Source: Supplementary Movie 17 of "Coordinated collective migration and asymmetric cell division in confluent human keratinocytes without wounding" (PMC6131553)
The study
The authors starve confluent sheets of cultured human HaCaT keratinocytes of serum, give serum back, and study cell movement, cell division and how cell contents are passed to daughter cells.

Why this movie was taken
It follows labelled cytoplasmic compartments in serum-stimulated HaCaT cells around division. Cells stably express GFP-Histone H2B (green, chromatin) and Snap-tagged OMP25, a mitochondrial protein. Two Snap dyes were added at different times: 647-SiR (blue) 5 h before serum stimulation and TMR-Star (red) 25 h after it. TMR-Star also stains vesicles in cells without the Snap tag; from LysoTracker co-staining the authors read these red vesicles as lysosomes. Single panel, live confocal imaging; the methods describe projected z-stacks with a 40x oil lens. The printed clock runs from 0 to 86 min over 44 frames, so about 2 min per frame. No scale bar is given.

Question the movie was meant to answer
Where are the red and blue labels relative to the nucleus and chromatin over time, and how are they distributed between the two daughter cells if a cell divides?

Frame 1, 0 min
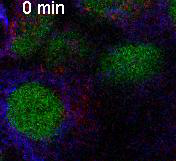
These are HaCaT keratinocytes in a confluent sheet, released from serum starvation more than a day before filming. Serum growth factors normally push such resting cells back into the cycle, so by now some could have replicated their DNA and be nearing mitosis. GFP-H2B marks chromatin. Snap-OMP25 sits in the outer mitochondrial membrane, and because each dye binds Snap covalently, 647-SiR should mark protein made before serum return, while TMR-Star fills sites made or left free since. TMR-Star also stains vesicles the authors read as lysosomes, so its signal cannot be taken simply as young mitochondria. The experiment asks whether these compartments are arranged unevenly around the nucleus, and whether division would pass them on equally.

At this moment the clearest cells are in interphase: the large rounded nucleus and its oval neighbour hold diffuse, smooth-edged H2B, with no condensed chromosomes. The large nucleus may belong to a G2 cell, but size alone cannot show that. Around it the cytoplasm already looks polarised, with 647-SiR strongest on the flank away from the oval nucleus and weak TMR-Star patches concentrated on the facing side. Cell borders are unlabelled and the signal is noisy, so some of that TMR-Star could belong to a neighbour.

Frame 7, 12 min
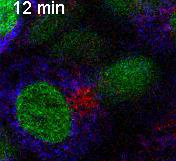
The large-nucleus cell is gathering its TMR-Star compartment into a compact juxtanuclear cluster against the nuclear flank facing the oval neighbour. A diffuse patch is already there at 2–4 min; between 4 and 8 min its area halves while its brightness nearly doubles, so its summed signal hardly changes and existing vesicles are probably drawing together. If these are lysosomes, as the authors read such vesicles, dynein is probably carrying them along microtubules toward the centrosome, which is not labelled here. The further brightening at 12 min may partly be a focus shift, since the nucleus sharpens and the fainter nuclei nearby have dimmed, although the oval neighbour keeps its brightness. 647-SiR stays mostly outside the cluster, surrounding the nucleus more evenly than the first note suggested; its continuity around the cluster favours this cell as owner, without proving it.

The nucleus has become more oval, and its H2B now shows darker gaps and a firmer rim. That could be early chromatin condensation or simply nucleoli coming into view; no separate chromosomes are visible, so mitosis is not established. The sheet is moving too: the two main nuclei approach each other, and a bright-H2B neighbour enters with dense 647-SiR along its edge.

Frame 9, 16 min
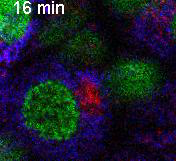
The large-nucleus cell now appears to be condensing its chromatin, which makes early prophase the likeliest reading. At 14 min its H2B turns granular, and by 16 min it forms coarse clumps and short strands, many against the nuclear edge, with small dark gaps between them. The oval neighbour stays diffuse, so a general change in image quality is a poor explanation. Cyclin B–CDK1 and condensin II typically drive this compaction in prophase. The nuclear outline is still sharp and 647-SiR stays largely outside it, so the envelope is probably intact.

The TMR-Star compartment remains a single cluster on the same nuclear flank, now tighter and somewhat elongated, with 647-SiR around it. Centrosome-directed transport could hold it there, so the one-sided arrangement persists into apparent mitotic entry. Nucleus and cluster shift together, but so do neighbouring nuclei, suggesting collective sheet movement or stage drift; the approach of the two main nuclei has largely stopped.

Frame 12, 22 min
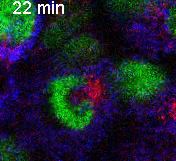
The large-nucleus cell has entered prometaphase, which confirms the earlier reading of prophase. Its envelope probably broke down between 16 and 18 min, because the sharp nuclear outline gives way within one frame to a dense H2B mass with chromosome arms trailing on the side away from the TMR-Star cluster. By 20 min the stragglers have joined a thick C opening toward the cluster, and by 22 min its ends curve further around.

The far edge of the chromatin moves toward the cluster much more than neighbouring nuclei shift, so this is not just drift. Spindle microtubules and kinetochore dynein are probably drawing chromosomes inward and arranging them around a forming spindle. The hollow suggests spindle poles near the cluster, but neither is labelled.

The TMR-Star compartment stays together on its original side, with weaker signal now reaching into the hollow. 647-SiR remains spread around the chromatin, so the two labels enter division differently arranged.

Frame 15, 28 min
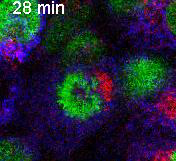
The dividing cell is still in prometaphase, and its chromosomes are going from an open C to a nearly closed ring. The gap facing the TMR-Star cluster is still open at 24 and 26 min. By 28 min, weaker, patchy H2B spans most of it, around a smaller hollow. In other dividing cells, chromosomes often form such a ring around the early spindle as microtubules capture kinetochores and motors move the arms outward. The hollow is therefore probably where the unlabelled spindle lies, seen partly end-on. That weakens the earlier suggestion that the poles sit near the cluster. There is no metaphase plate in profile and no separation of chromatids.

As the ring closes, the TMR-Star compartment lies mostly outside it, flattening from a compact spot into a crescent along the same flank, with one small patch beside its end. The closing chromatin may be displacing these vesicles while they stay grouped. 647-SiR remains diffuse around the chromosomes, so the asymmetry persists, but which daughter would inherit the cluster depends on the spindle axis.

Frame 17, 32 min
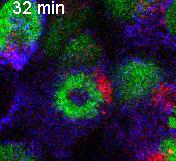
The dividing cell has completed its chromosome ring. Patchy H2B still marks the side facing the TMR-Star cluster at 30 min, but by 32 min the chromatin surrounds a clear, nearly central hollow. This supports a spindle seen largely end-on, with microtubules probably filling the hollow while kinetochores and arms spread around it. The cell is in late prometaphase or perhaps early metaphase; an end-on plate would look similar, and no chromatids have separated.

The TMR-Star compartment remains a narrow crescent along the ring's outer flank, with its small satellite still nearby. If the spindle really points through the ring, these vesicles lie beside its equator rather than at one pole, so their one-sidedness does not yet predict unequal inheritance. A later spindle tilt could change that.

647-SiR remains diffuse around the chromosomes, with faint signal in the hollow, possibly from mitochondria above or below the ring. The bright-H2B neighbour keeps its dense 647-SiR beside its interphase nucleus.

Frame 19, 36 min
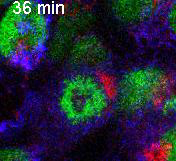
The dividing cell is holding its chromosome ring without separating chromatids, roughly 18–20 min after its envelope probably broke down. In human cells, the spindle checkpoint restrains APC/C–Cdc20 until kinetochores attach, so this pause probably reflects final attachments and alignment, although neither is labelled here. The hollow is round at 34 min but narrower and off-centre at 36 min, with broader H2B on the side toward the TMR-Star cluster. Chromosome movements or a slight spindle tilt could cause this, but so could noise or a focus change. An end-on spindle still fits best.

The TMR-Star compartment remains a single wedge on the same outer flank, a little further around the ring from where its satellite lay. That satellite is faint by 36 min and may have dispersed, joined the cluster or left focus. The ring and several neighbours shift together, so most of the displacement is sheet movement or drift. 647-SiR stays diffuse around the chromosomes, and inheritance remains undecided.

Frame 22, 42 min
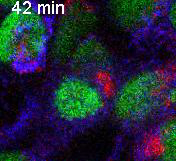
The dividing cell has filled its chromosome ring. By 38 min patchy H2B covers most of the hollow, at 40 min only a faint centre remains, and by 42 min the chromatin is a nearly continuous disc. The likeliest reading is a metaphase plate still seen largely end-on, with chromosomes congressing into the middle of the ring. The outline also goes from ragged to smoother and flattens, its short axis falling by nearly a fifth since 38 min while the long axis barely changes, which could be the start of a tilt. It could instead mark early anaphase, with two chromatid sets separating along the viewing axis and overlapping. Spindle tilt or a focus change could also help fill the hollow; no two separate masses are visible, so anaphase is unproven.

The TMR-Star compartment keeps its flank and its overall length, but bends around the chromatin and becomes two-lobed by 42 min, perhaps as vesicle groups loosen, though the lobes remain joined. 647-SiR still surrounds the chromatin diffusely. Neither label has yet been assigned to a daughter.

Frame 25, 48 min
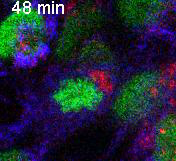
The dividing cell appears to be in metaphase, and its plate is probably starting to tilt out of the end-on view. The chromosome disc stays filled, then becomes narrower in one direction while keeping its full width, turning from nearly round into a notched oval by 48 min. Astral microtubules pulled by cortical dynein commonly rotate spindles this way, though chromosomes shifting within the plate, or a focus change, could also alter the outline.

Chromosome arms fringe the disc, most obviously at 46 min, and no second chromatin mass appears. Six minutes on, that makes the early anaphase suggested at 42 min less likely, without excluding overlap along the viewing axis.

The TMR-Star compartment's two lobes merge back into one band close against the chromatin, so the loosening did not last. If the plate is tilting along its short axis, the band now lies beside one face near its end, which could favour one daughter. 647-SiR still surrounds the chromosomes.

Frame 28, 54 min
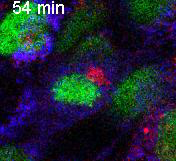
The dividing cell is still holding its chromosomes together, 36–38 min after its envelope probably broke down, most likely in metaphase. Cultured human cells often spend about this long before anaphase, so the wait alone does not indicate a fault; the spindle checkpoint may still be restraining APC/C–Cdc20, or it may just have been satisfied. The H2B mass stays a filled oval of much the same length and width, with no second mass or cleft between chromatids. The tilt suggested at 48 min has therefore not clearly progressed. By 54 min the oval lies slightly oblique, perhaps from spindle rocking, but one frame cannot establish a rotation.

The TMR-Star compartment remains against the same side of the chromatin, going from a long band to a compact patch with a weaker tail. The vesicles may be regrouping, or some may have left focus. Patch and chromosomes shift together, much as the oval neighbour does, so most of that movement is shared. 647-SiR remains diffuse around the plate, and inheritance is still undecided.

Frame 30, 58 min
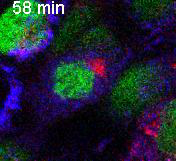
The dividing cell has abruptly rearranged its chromosomes, either by swinging its metaphase plate or by starting anaphase. The H2B mass is narrowest and brightest at 56 min, when the plate lies nearest to edge-on; by 58 min it is rounder and dimmer, its short axis broadened by nearly half and its long axis shortened by about an eighth. Its summed H2B hardly changes, so the chromatin has spread out rather than merely left focus. Cortical dynein pulling on astral microtubules could have turned the plate back toward end-on, which would mean the earlier tilt was reversible rocking. The shortening could instead mean that separase has released the chromatids and two sets are moving apart obliquely, still overlapping. No cleft divides them, so anaphase remains unproven about 40 min after probable envelope breakdown.

The TMR-Star compartment has drawn in its tail and stays as one compact patch at the same corner of the chromatin, while 647-SiR surrounds the chromosomes. The labels therefore remain differently arranged, but no daughter can yet be assigned.

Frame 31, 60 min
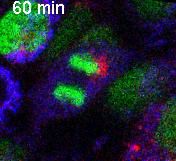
The dividing cell is now clearly in anaphase: its chromosomes have split into two parallel H2B bars with a wide, chromatin-free gap between them. Separase has presumably cut cohesin after APC/C–Cdc20 activation, letting shortening kinetochore fibres and spindle elongation pull the chromatids apart. Such a wide gap only 2 min later suggests that the broadened mass at 58 min was probably already early anaphase, with overlapping sets, rather than a plate swinging back. Both bars are seen nearly edge-on, so the spindle axis now lies largely within the image plane, no longer end-on.

The TMR-Star compartment has stayed together, slightly looser, against one end of the chromatid set nearer to it; no comparable cluster accompanies the other set. If the furrow forms midway, that daughter should receive most of it, though no furrow is visible yet. 647-SiR lies around both sets and between them, so it looks more evenly shared.

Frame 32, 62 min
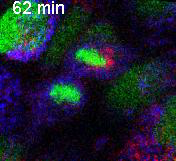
The dividing cell has moved into late anaphase and has probably begun cytokinesis. In 2 min the two chromatid sets move about a third further apart, far more than neighbouring nuclei shift, so spindle elongation (anaphase B) is probably contributing. Both H2B masses remain compact, with no sign of decondensation.

647-SiR, continuous across the gap at 60 min, now forms a halo around each set, joined by a narrower bridge, with dark indentations on both sides of the midzone. The likeliest cause is a furrow cutting in as RhoA at the equator drives an actomyosin ring, although membrane and ring are unlabelled. Mitochondria clearing from the midzone could look similar.

The TMR-Star compartment travels with its chromatid set, spreading into two patches around that end and a thin streak along the face toward the midzone. Nearly all of it now lies on one side of the presumed furrow, strengthening the expectation of unequal inheritance, whereas 647-SiR surrounds both sets. This does not show active sorting: the cluster's position before the split could suffice.

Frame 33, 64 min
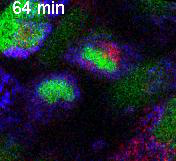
The dividing cell is in late anaphase or early telophase, and cytokinesis has probably progressed. The chromatid sets move roughly a fifth further apart and their axis swings by about 20 degrees, as daughters often do while elongating and respreading. Neighbours shift too, so not all the displacement is spindle-driven. 647-SiR no longer visibly bridges the gap but forms two separate halos of similar density, which supports the furrow proposed at 62 min, although a thin intercellular bridge would be invisible.

In the daughter without the cluster, H2B becomes broader and dimmer, with a notch facing away from its sister. Chromatin curving around a spindle pole and starting to loosen could explain this, but so could tilt; its sister stays a compact bar, so decondensation is unproven.

The TMR-Star compartment divides into two unequal groups on opposite faces of the same chromatid set. The larger gathers on the outward flank, perhaps drawn by dynein toward the unlabelled centrosome; the smaller, a little over half as bright at its peak, forms a crescent on the midzone face. Both stay with this daughter, and the sister has no comparable cluster. Unequal inheritance now looks likely, while 647-SiR surrounds both sets.

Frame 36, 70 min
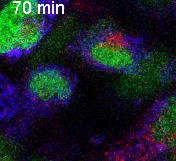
The daughters are now in telophase and are probably rebuilding their nuclei. Both H2B masses expand and dim: the cluster-bearing daughter's narrow bar widens into a smooth oval by 70 min, while its sister grows rounder and paler, still notched on its outward side. Because both change, the decondensation left unproven at 64 min is now likely, although tilt or focus may exaggerate it in the paler sister. Falling CDK1 activity and returning phosphatases normally loosen chromatin while membrane re-forms around it, but no envelope is labelled.

The chromatin masses move about a quarter to a third further apart in opposite directions, more than shared drift explains. Daughters respreading and crawling apart after cytokinesis could do this; abscission is not visible.

The main TMR-Star group remains a juxtanuclear cluster on its daughter's outward flank. The smaller group on the sister-facing side stays distinct at 66–68 min, about two-thirds as bright at its peak, and dims without vanishing by 70 min. The sister shows only specks near noise, so both groups support unequal inheritance of this compartment. 647-SiR surrounds both nuclei in separate, somewhat uneven halos.

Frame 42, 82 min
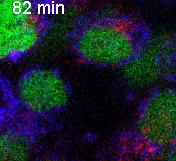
The two daughters have reached late telophase or early G1 and are rebuilding interphase nuclei. H2B spreads and dims in both: the cluster-bearing daughter's nuclear profile nearly doubles in area, while its sister's grows by more than half and its notch largely fills, leaving smooth outlines without visible chromosomes. Nuclear import through a re-formed envelope probably drives this swelling as chromatin loosens, although nuclei flattening while daughters respread would also enlarge their profiles. The nuclei move about a tenth further apart by 74 min and then stop separating.

The main TMR-Star cluster stays on the outward flank of its daughter's nucleus, becoming looser and shifting along it; about a third of its bright signal disperses or leaves focus. The smaller group dimmed at 70 min brightens again at 72 min and persists near the nucleus's other end at 76–78 min and on its sister-facing edge at 80–82 min. It is therefore more likely the group that separated around 64 min than vesicles newly spreading from the cluster, with focus changes explaining its flicker. The sister still has no comparable cluster, so unequal inheritance persists as the nuclei re-form. 647-SiR surrounds both nuclei, but a neighbour's signal beside the sister prevents a fair comparison of amounts.

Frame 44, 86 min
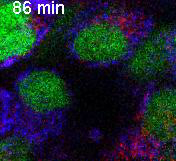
The daughters are settling into early G1, and nuclear rebuilding has slowed: over 4 min both nuclear profiles enlarge only slightly, and H2B stays diffuse. The sister's nucleus keeps a tapered corner, perhaps shaped by the cytoskeleton as that cell respreads.

The inherited TMR-Star compartment is loosening. The streak against its daughter's nucleus at 82 min broadens at 84 and by 86 min forms scattered patches reaching into the outward cytoplasm, intermingled with 647-SiR. If these are lysosomes, kinesins may be carrying some outward as the cell flattens, though a focus change could contribute. The smaller group on the sister-facing side is still just visible at 84 min and gone by 86 min, having dispersed or left focus.

The sister still shows only faint specks, so this division apparently passed TMR-Star mainly to one daughter while 647-SiR reached both. The vesicle staining prevents reading that as unequal inheritance of young mitochondria, and one division cannot distinguish active sorting from the cluster's position before the split.

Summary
Serum growth factors normally push resting keratinocytes back into the cycle, and here one HaCaT cell divides within a moving sheet. Its TMR-Star vesicles, probably lysosomes, gather beside the nucleus by 8–12 min, just before H2B shows chromatin condensing (14–16 min). The envelope probably breaks down at 16–18 min. Chromosomes then form a C and a ring (20–36 min), which fills into a plate seen largely end-on (about 40 min) that narrows toward edge-on by 56 min. The spindle checkpoint presumably restrains separase until kinetochores attach. Chromatids may begin separating at 58 min and are clearly apart at 60 min. A furrow probably cuts in at 62–64 min, as 647-SiR resolves into two halos. H2B spreads and dims from about 64 to 86 min as the daughters rebuild interphase nuclei, which stop moving apart at about 74 min. The TMR-Star cluster keeps to one flank until anaphase, travels with one chromatid set, divides at about 64 min into a larger outward and a smaller sister-facing group around that same set, and loosens by 86 min, while 647-SiR stays widely distributed.

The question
The movie answers this partly. Before and during mitosis, the TMR-Star compartment lies on one side of the nucleus or chromosomes, while 647-SiR surrounds them more broadly (28 and 48 min). At division, all clearly bright TMR-Star goes with one daughter (60–64 min) and remains there at 86 min, its sister showing only faint specks. 647-SiR surrounds both daughters, with mean density around the two chromatid sets differing by less than about 15% at 60–66 min, but noise, unlabelled borders and nearby cells prevent measuring total amounts. The one-sided position is clear; active sorting is not shown. Because TMR-Star also stains vesicles, this is best read as unequal inheritance of probable lysosomes, not of young mitochondria, and it is a single division. In human neural stem cells, too, a subset of divisions shares lysosomes unequally (PMC8836802).

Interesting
First, the TMR-Star vesicles cluster shortly before visible condensation, hold together through metaphase, and then divide into two unequal groups that both stay with the same daughter. Dynein or tethering between vesicles could hold them together until anaphase. I am fairly sure of the cohesion and later split, unsure of the timing link. Labelling LAMP1 and centrosomes, and inhibiting dynein or disrupting microtubules, would test it.

Second, the spindle seems to turn from end-on at 28–40 min to in-plane by 60 min: the plate's short axis nearly halves between 38 and 56 min while its long axis stays constant. Late reorientation could decide which daughter receives an off-centre cluster. I am moderately sure of the turn, since focus may contribute; its effect on inheritance is a guess. Tubulin imaging in 3D, with LGN or NuMA depletion, would test it.

Third, the bright-H2B neighbour has an indented or hollow-looking nucleus at 48 min, with TMR-Star specks in the hollow and dense 647-SiR beside it; by 86 min its visible nucleus looks fuller. A crowded organelle hub could dent the nucleus, though overlap in projection could mimic this. My confidence is low; lamin and centrosome labels in unprojected stacks would help.

